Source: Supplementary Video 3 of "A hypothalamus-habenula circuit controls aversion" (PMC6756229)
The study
The authors compare glutamatergic (Vglut2) neurons of the lateral hypothalamic area (LHA) and neurons of the globus pallidus internal segment, which project to the lateral habenula, using tracing, optogenetics and calcium imaging in behaving mice.

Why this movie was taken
To record single LHA Vglut2 neurons during fear conditioning. A Vglut2-Cre mouse expresses the calcium sensor GCaMP6s (brighter when calcium rises) in LHA Vglut2 neurons, not selected by projection, imaged through an implanted GRIN lens with a head-mounted miniature microscope. A 10 s tone is paired with a mild foot shock (0.4 mA) in its last 1 s. Left: Day 1; right: Day 2. Grey-scale images on top; green, red and blue arrowheads mark three selected neurons, whose traces are drawn below in matching colours. Dashed lines: tone start, then shock start. Note and lightning icons presumably stand for tone and shock. Played at 2x; trace scale bars 5 s and 6 sd (standard deviations); no clock or spatial scale.

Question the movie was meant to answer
How does the calcium signal of individual neurons behave around the tone and the shock on each day?

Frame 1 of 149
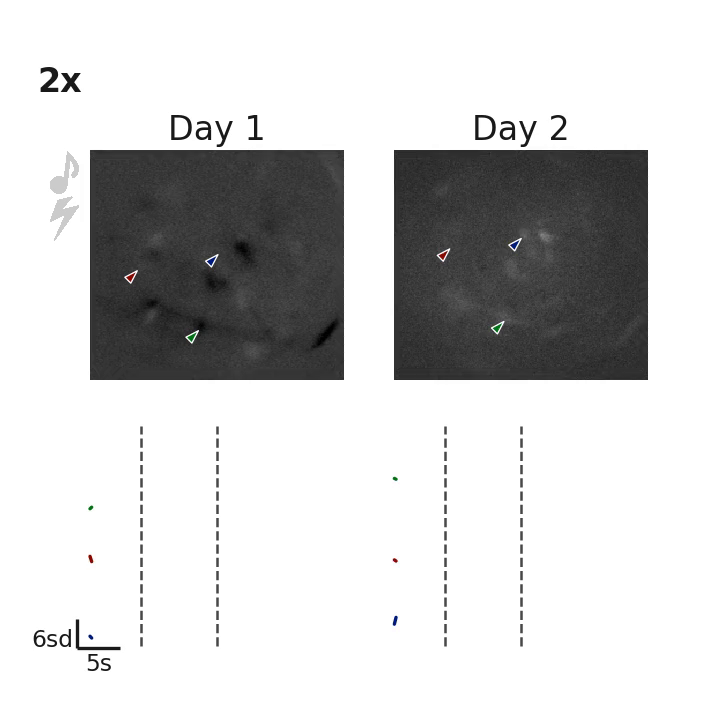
The cells here are glutamatergic (Vglut2) neurons of the lateral hypothalamic area in a behaving mouse. They release glutamate onto targets that, in other work, include the lateral habenula, where this input carries foot-shock-driven excitation and supports escape (PMC5606847). These neurons were not chosen by projection, so some may send axons elsewhere. When a neuron fires, calcium enters through voltage-gated channels and GCaMP6s brightens. The sensor's half-decay in mouse cortex ranges from about 0.5 to 1.8 s (PMC4177405), so it reports bursts and sustained firing rather than single spikes.

The experiment asks whether these neurons respond to the foot shock itself, to the tone that comes to predict it, or to both, and whether this changes from Day 1 to Day 2. The three marked cells form a roughly similar triangle on both days, which hints at the same neurons, but their spacing differs by up to about a cell width, so the match is not certain.

The mouse is now in the baseline period, about 6 s before the tone, with both stimulus icons faded and the traces barely begun. None of the marked neurons stands out brightly, although a few unmarked cells glow weakly on Day 2, probably from spontaneous activity. The dark patches on Day 1 may be cells or vessels below a subtracted reference image, so they need not mean inhibition. With so little trace, baseline activity cannot yet be judged.

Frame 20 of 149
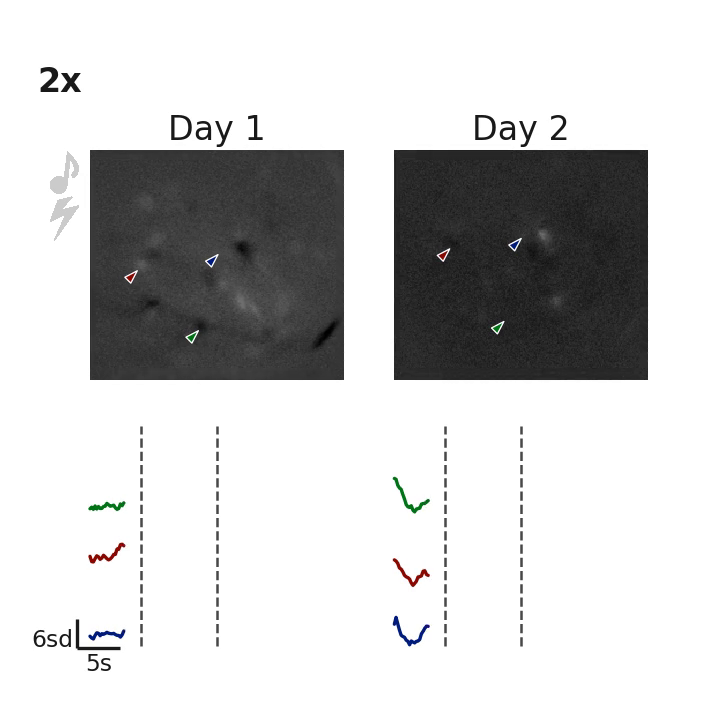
The LHA neurons are active before any stimulus: the tone is still about 2 s away, so these changes are spontaneous or tied to behaviour we cannot see. On Day 2 all three marked neurons fall together by roughly 5-7 sd over about 2 s, then partly recover, the blue-marked cell most. The clip probably begins on the tail of a shared bout of firing, perhaps linked to movement or arousal, with calcium being cleared and GCaMP6s decaying. But the whole field dims in parallel, so out-of-focus neuropil light or brain motion could contribute to this common drop.

Individual activity is clearer in two unmarked Day 2 neurons, which brighten locally as the rest stays dim. On Day 1 the green- and blue-marked neurons stay nearly flat, the red-marked one climbs about 2-3 sd, and unmarked cells nearby brighten. Any tone response, especially on Day 2, must therefore be judged against a moving baseline.

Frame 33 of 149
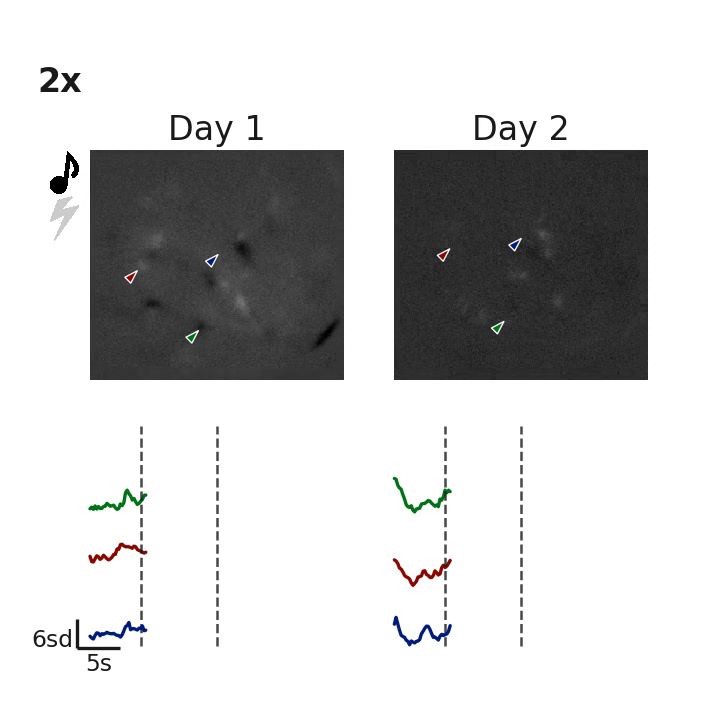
The tone has now been on for only about 0.5 s, and none of the marked LHA neurons shows a clear response to it. On Day 1 the green- and blue-marked neurons produced a brief shared rise of about 3 sd nearly 2 s before the tone. The whole field brightened with them, so shared input, perhaps arousal or movement, or common background light could explain it. At tone onset the green-marked neuron rises again, but by less than this spontaneous event, while the blue-marked one stays level and the red-marked one drifts down.

On Day 2 all three climb about 3 sd, but the green- and red-marked neurons began before the tone. Only the blue-marked neuron makes much of its rise after onset, and it made a similar one unprompted earlier. GCaMP6s needs a few hundred milliseconds to report a burst, so a tone response could still be building. Unmarked cells nearby light up faintly as the brighter pair dims, suggesting that different cells fire at different times.

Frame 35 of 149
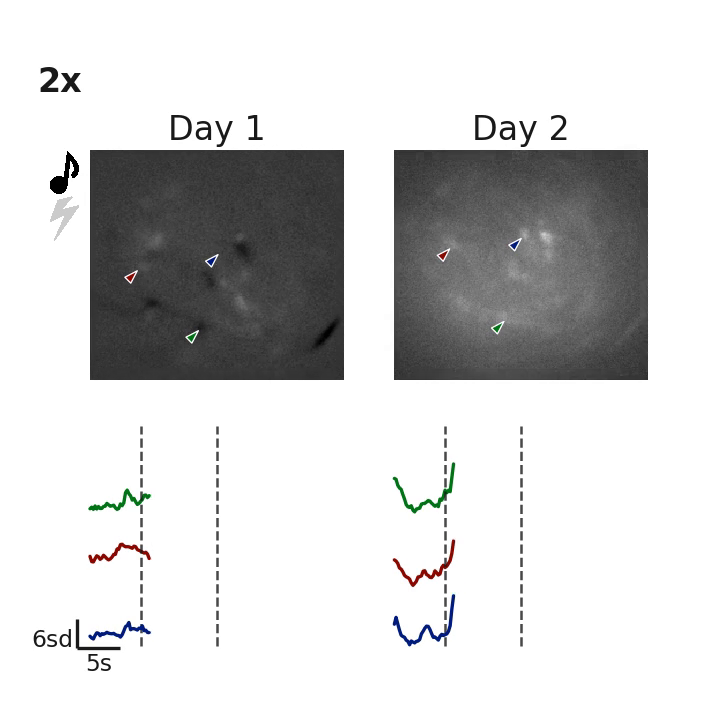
On Day 2 the LHA neurons now surge together, within about 1 s of tone onset and roughly 8 s before the shock, so the shock of this trial cannot be the cause. In about 0.4 s the blue-marked neuron gains about 5 sd, the green-marked about 4 and the red-marked about 3, far steeper than their earlier climb and above their levels at the start of the clip. This probably reflects a burst of firing that loads GCaMP6s with calcium, and it makes the response that was still unclear at 0.5 s much more likely.

The blue-marked neuron and the unmarked pair beside it brighten locally, but the whole field glows too, doubling in mean brightness. Many cells and their neuropil may be recruited at once, and this diffuse light may inflate each trace.

On Day 1 the same tone leaves the green- and blue-marked neurons nearly level while the red-marked one falls slightly. The contrast fits a learned response to the tone, but arousal or movement on this single trial could also produce it.

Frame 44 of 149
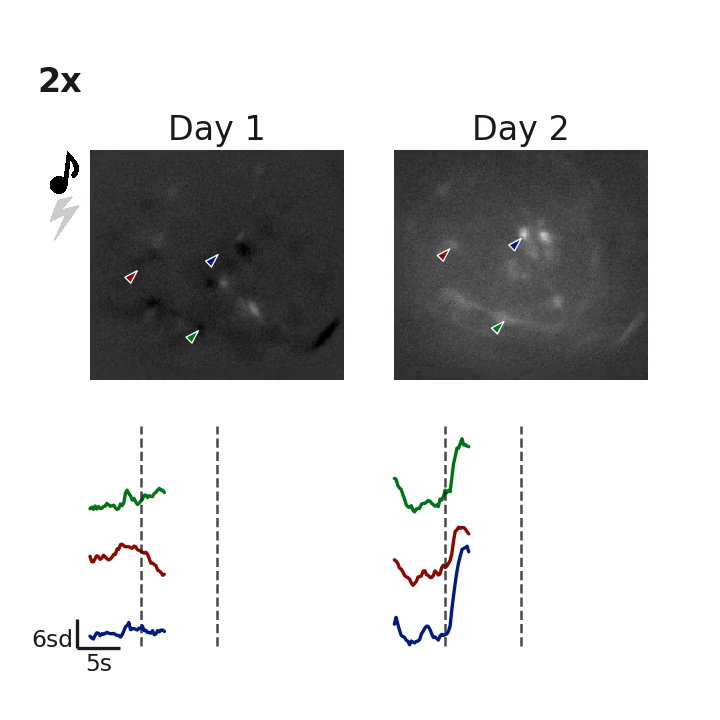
On Day 2 the LHA neurons reach the peak of their response about 2-2.5 s into the tone, with the shock still more than 6 s away. From tone onset the blue-marked neuron gains about 19 sd, the green-marked about 11 and the red-marked about 8. The red- and green-marked neurons crest first, then all three slip by about 1 sd or less. Firing has probably eased after an initial burst, with slow GCaMP6s decay holding the signal up.

The diffuse glow peaks about 1 s before the traces do and then fades, while the blue-marked neuron keeps rising and it and its unmarked neighbours stay sharply bright, so stray light cannot explain that neuron's whole response. The green-marked neuron lies along a glowing band and is harder to isolate. Another unmarked neuron lights up late, suggesting staggered recruitment.

On Day 1 the blue-marked neuron stays flat and the green-marked rises only 2-3 sd. The red-marked falls about 5 sd, to below its starting level; firing may be ending or suppressed. An unmarked neuron brightens, so the population is not silent.

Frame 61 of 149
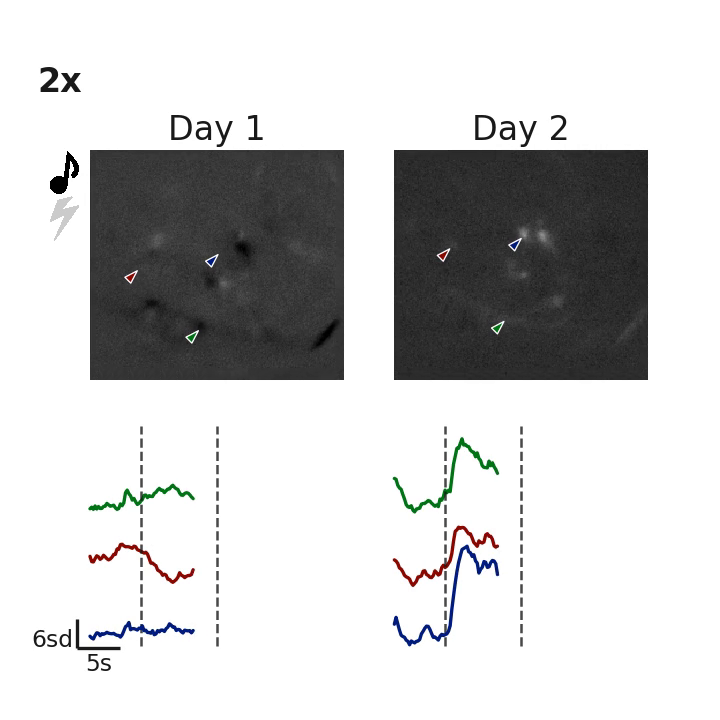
On Day 2 the LHA neurons settle from a shared burst into a smaller, uneven response that lasts through the tone, about 6 s after onset and nearly 3 s before the shock. The green- and red-marked neurons each lose about half of their rise, while the blue-marked keeps roughly three-quarters, still about 14 sd above its tone-onset level. Because GCaMP6s should have cleared more than that in some 3.5 s, the blue-marked neuron is probably still firing. Its small rebounds, and the red-marked neuron's, fit renewed bursts.

The diffuse glow is mostly gone, yet the blue-marked neuron and its unmarked neighbour stay bright and another unmarked cell dims and re-brightens, so this later activity belongs to individual cells. The band beside the green-marked neuron also fades, so that trace may partly follow the band as well as the cell.

On Day 1 the green-marked neuron falls back to within about 1.5 sd of its tone-onset level, the blue-marked stays nearly flat, and the red-marked bottoms out and begins recovering. A bright unmarked cell fades, showing no shared sustained response.

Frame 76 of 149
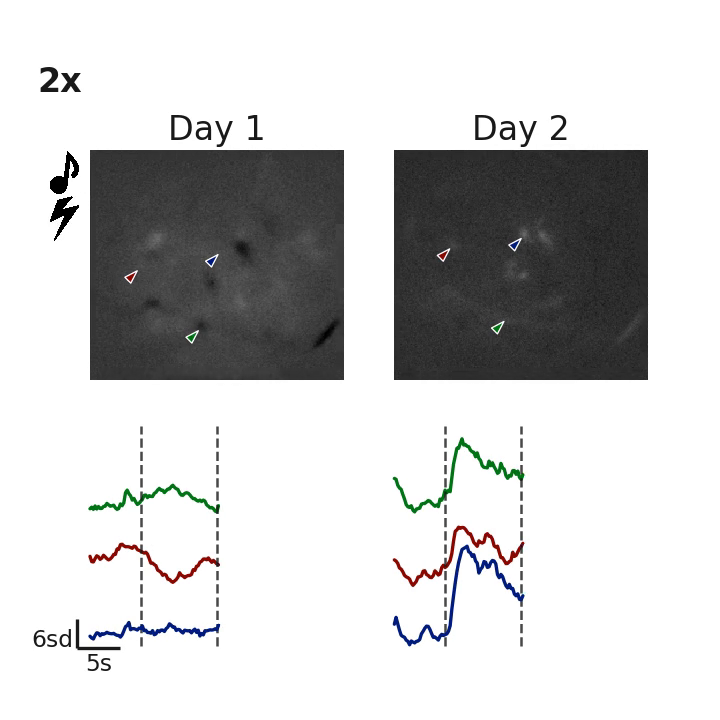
The shock has just begun, and the LHA on Day 1 is already responding as a population. Within about 0.2 s a diffuse glow spreads across the field, most strongly among the central cells. This is probably the first shock-driven calcium in many neurons and their neuropil, though a startle movement could add to it. The green- and blue-marked neurons have turned up by only about 1 sd and the red-marked one has not risen, as expected while GCaMP6s is still catching up. Before the shock, the red-marked neuron had recovered most of its dip and the green-marked one had drifted down, so neither shows clear anticipation.

On Day 2 the tone response keeps fading. The blue-marked neuron falls to about 8 sd above its tone-onset level and the green-marked to about 4, so firing has probably slowed. The red-marked neuron nearly reaches its tone-onset level, then climbs about 4 sd, starting well over 1 s before the shock. That renewed burst could be anticipation or spontaneous activity, but the shock did not start it.

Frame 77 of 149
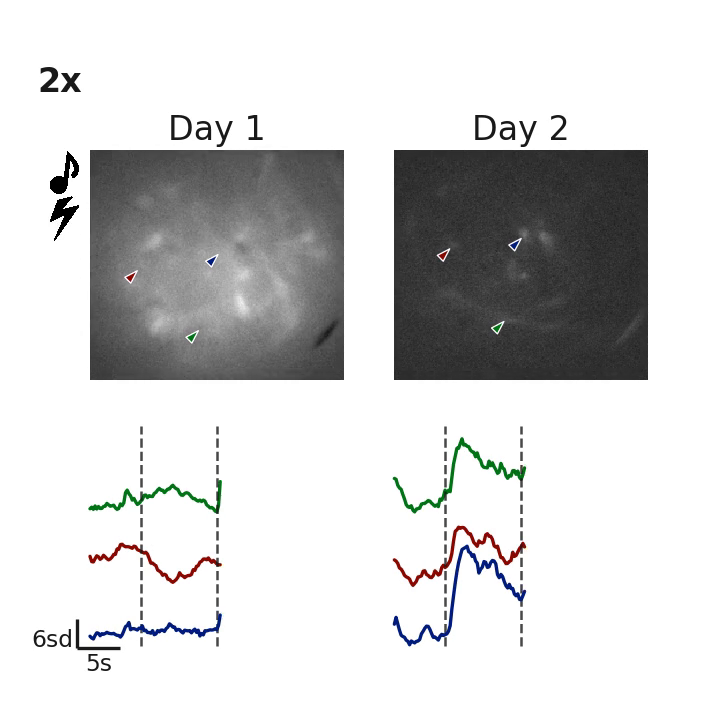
On Day 1 the shock now drives a population-wide calcium surge in the LHA. In about 0.2 s, well under half a second after shock onset, the green-marked neuron jumps roughly 5 sd and the blue-marked one about 2, while the red-marked one stays level. Several unmarked neurons stand out against a strong diffuse glow, so many cells probably fire near-synchronous bursts that also load their neuropil. The glow noted just before was only a faint beginning.

The dark streak near the field edge stays in place, arguing against a large sideways shift unless the frames were already aligned, though startle could move the focal plane. Several dark patches among the cells fill in, so some may be neurons now above their reference brightness, or simply swamped by diffuse light, which may also inflate the traces.

On Day 2 the green-marked neuron gains about 2 sd along a brightening band and the blue-marked about 1, while the red-marked hardly changes. No comparable glow appears, so the shock response is smaller or later so far.

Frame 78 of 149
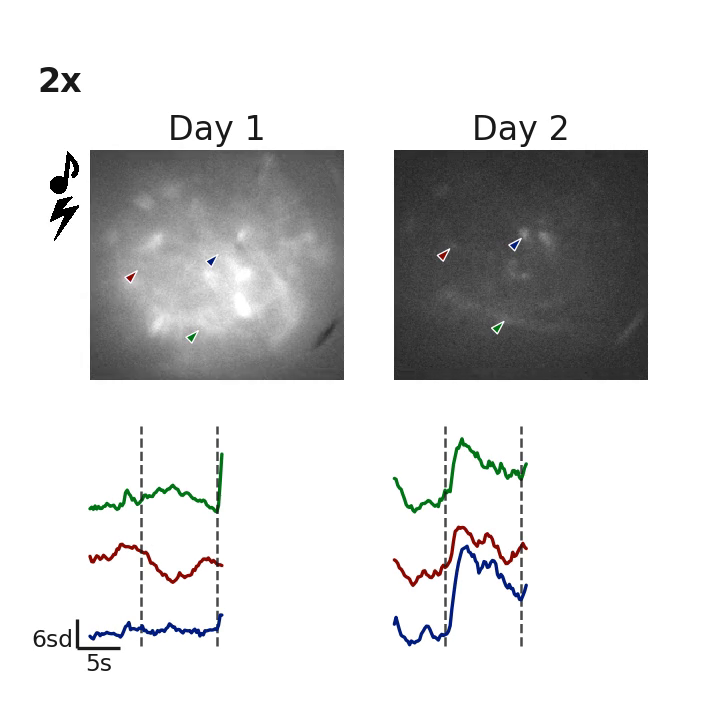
On Day 1 the shock response keeps growing, and the marked neurons now separate. About 0.5 s after shock onset, the green-marked neuron gains another 5-6 sd in roughly 0.2 s, putting it about 11 sd above its pre-shock level. Its firing has probably outpaced calcium clearance. The blue-marked neuron stops at its 3 sd rise and the red-marked stays level, even though the field brightens around both. This weakens my earlier worry that diffuse light inflates every trace: the traces follow how far each cell stands out from its surround rather than its raw brightness. Subtracting so bright a surround could also hide small responses.

Several unmarked neurons brighten, including one beside the blue-marked cell and the already bright central pair. Cells and streak hold position, so recruitment explains this better than sideways motion, though a focus shift remains possible.

On Day 2 the blue-marked neuron adds about 1-2 sd and the green-marked about 1, while the red-marked slips slightly. Only a faint glow has begun to spread, so the shock is still evoking a weaker or later response atop the fading tone response.

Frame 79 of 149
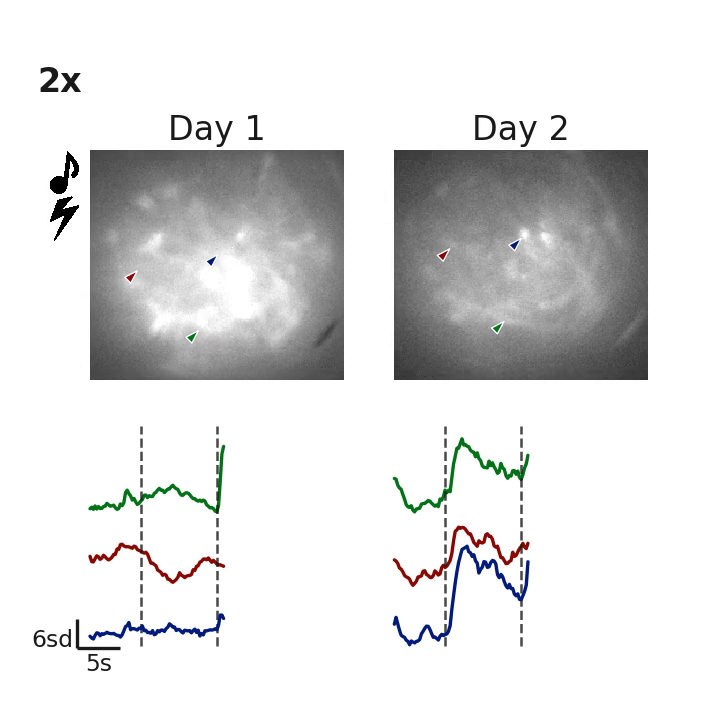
On Day 2 the LHA population now joins the shock response, about 0.7 s after shock onset. The faint glow turns abruptly into a strong one across the field while the blue-marked neuron and its unmarked neighbour sharpen, so many cells and their neuropil are probably firing together. The blue-marked neuron gains about 5 sd in roughly 0.2 s, climbing from its fading tone response to within 3-4 sd of its earlier peak. The green-marked adds about 2 sd and the red-marked only about 1, within its usual fluctuation. The population surge therefore comes about 0.4 s later than on Day 1. The delay could reflect altered recruitment or just imprecise shock timing, and startle could still shift focus.

On Day 1 the green-marked neuron adds only about 2 sd, so its calcium rise is slowing, while the blue-marked slips slightly and the red-marked stays level. Central unmarked cells brighten until they merge, probably near display saturation, so recruitment there is still growing.

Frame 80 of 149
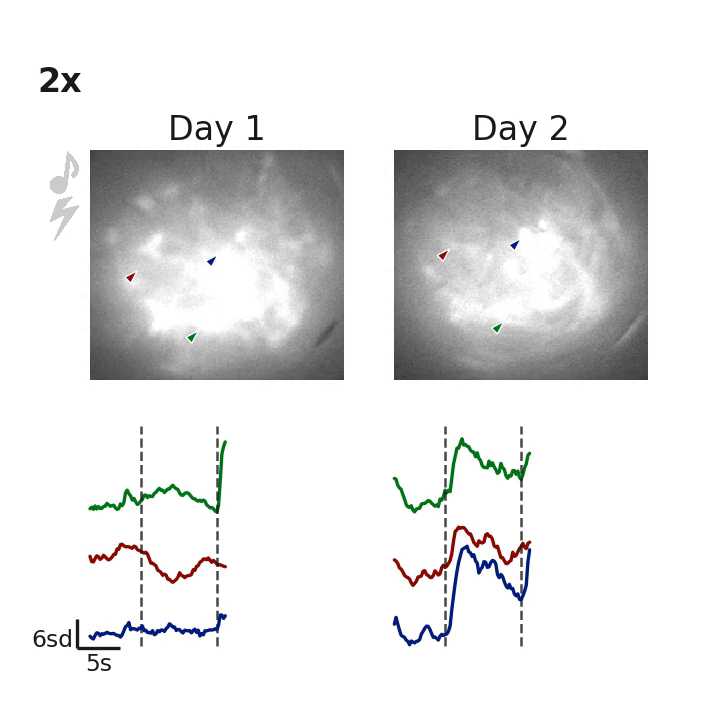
The tone and shock have just ended, about 1 s after shock onset, and the LHA population on Day 2 is now in a full surge. In about 0.2 s the centre brightens to near display saturation, and unmarked neurons appear beside the bright pair and out near the red-marked cell. Many cells and their processes are probably bursting together, since the cells and edge streak hold position, though a focus change remains possible. The blue-marked neuron gains another 2-3 sd, reaching about 10 sd above its pre-shock level and within about 1 sd of its tone peak, so it responds strongly to both stimuli. The green- and red-marked neurons add less than 1 sd despite the glow around them, another sign that the traces do not simply follow diffuse light.

On Day 1 the green-marked neuron gains only about 1 sd, to roughly 14 sd above its pre-shock level, so its rise is almost over. The blue- and red-marked neurons barely change. The strongest marked responder therefore differs between days.

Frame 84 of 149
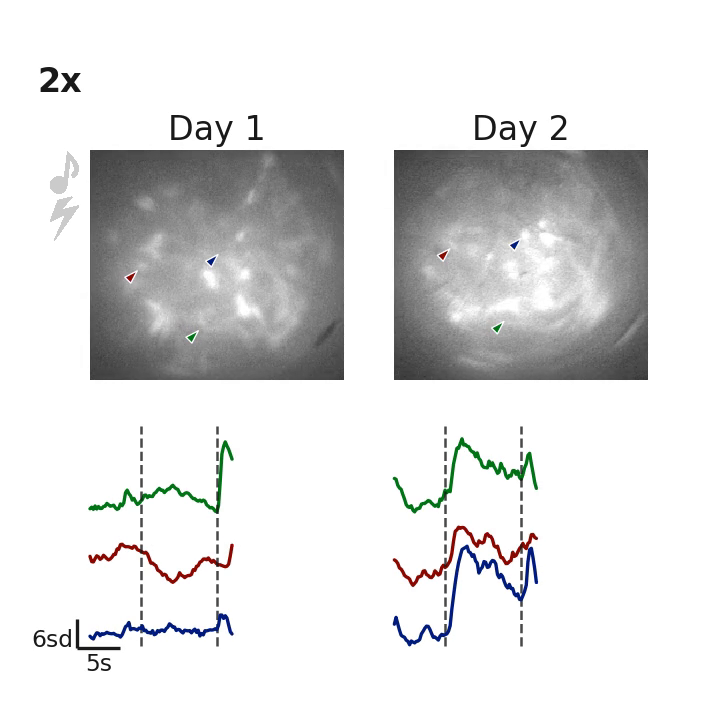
With the shock over, the LHA population burst is fading on both days, although individual neurons are out of step. On Day 1 the diffuse glow loses roughly a third of its brightness in about 0.6 s, while several central unmarked neurons stay bright. That pace fits ordinary GCaMP6s decay after a burst, so no movement or focus shift is needed to explain it, though neither is excluded.

The green-marked Day 1 neuron passes a brief peak and falls about 3 sd, and the blue-marked one drops to slightly below its pre-shock level. The red-marked neuron's trace instead climbs about 4-5 sd as the field dims. Its own brightness does not rise, though; it only fades more slowly than its surround. Delayed firing could do this, but the fading background could equally unmask an earlier response.

On Day 2 the glow holds near its peak about 0.4 s longer before fading. The green- and blue-marked neurons each lose about 7 sd; of the two, only the blue-marked stays above its pre-shock level. The red-marked rises about 2 sd, then slips, again peaking last.

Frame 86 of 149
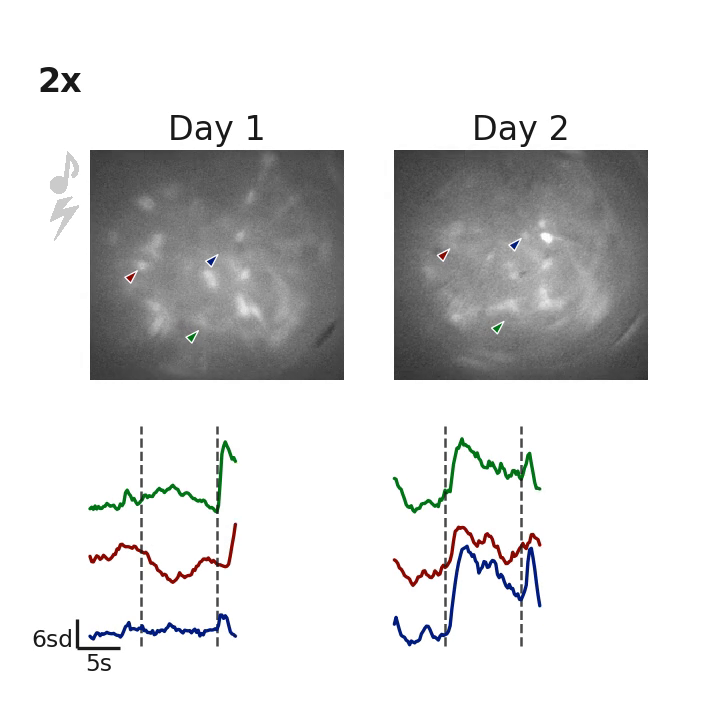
The LHA neurons are now splitting into late and finished responders, about 2 s after shock onset and 1 s after the shock ended. On Day 1 the red-marked neuron gains another 4 sd in about 0.4 s, reaching roughly 7-8 sd above its pre-shock level. A spot beside its arrowhead stands out more clearly as the field dims, so the activity belongs to that cell, but the spot itself only holds its brightness while its surround fades. Delayed firing, from slower inputs or post-shock arousal, is therefore possible but not separated from a longer-lasting response that began with the shock. The green-marked neuron's decline slows about 10 sd above its pre-shock level, so some firing may persist, while the blue-marked one stays near baseline.

On Day 2 the blue-marked neuron loses another 4 sd and drops just below its pre-shock level, though it stays above its tone-onset level. It has lost half its signal in about 0.9 s, within the range reported for GCaMP6s (PMC4177405), so firing has probably stopped abruptly. The green-marked neuron levels off and the red-marked slips 1-2 sd. An unmarked neuron near the blue-marked one stays intensely bright as the glow clears, so its calcium outlasts the shared surge.

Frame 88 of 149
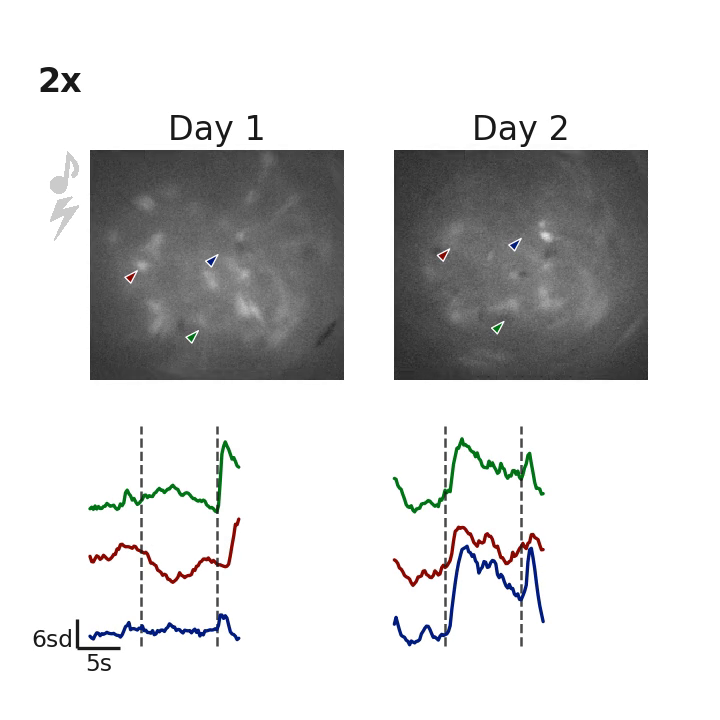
The LHA neurons are winding down from the shock on Day 2, while Day 1 keeps a longer aftermath, about 2.5 s after shock onset. On Day 2 the blue-marked neuron loses another 3-4 sd, leaving it only about 3 sd above its tone-onset level. It has shed most of its signal in about 1.5 s, against roughly a quarter over some 3.5 s of tone. Its firing has therefore probably almost stopped, which supports sustained firing during the tone. The green-marked neuron is back near its tone-onset level, and the red-marked slips to about its pre-shock level. The unmarked neuron that outlasted the surge now dims too, and dark patches reappear among the cells as shared activity fades.

On Day 1 the red-marked neuron adds about 2 sd to reach roughly 9 sd above its pre-shock level, half its earlier pace, so its climb is slowing. The green-marked drops only about 1 sd, perhaps because some firing continues, while the blue-marked one sits slightly below its pre-shock level.

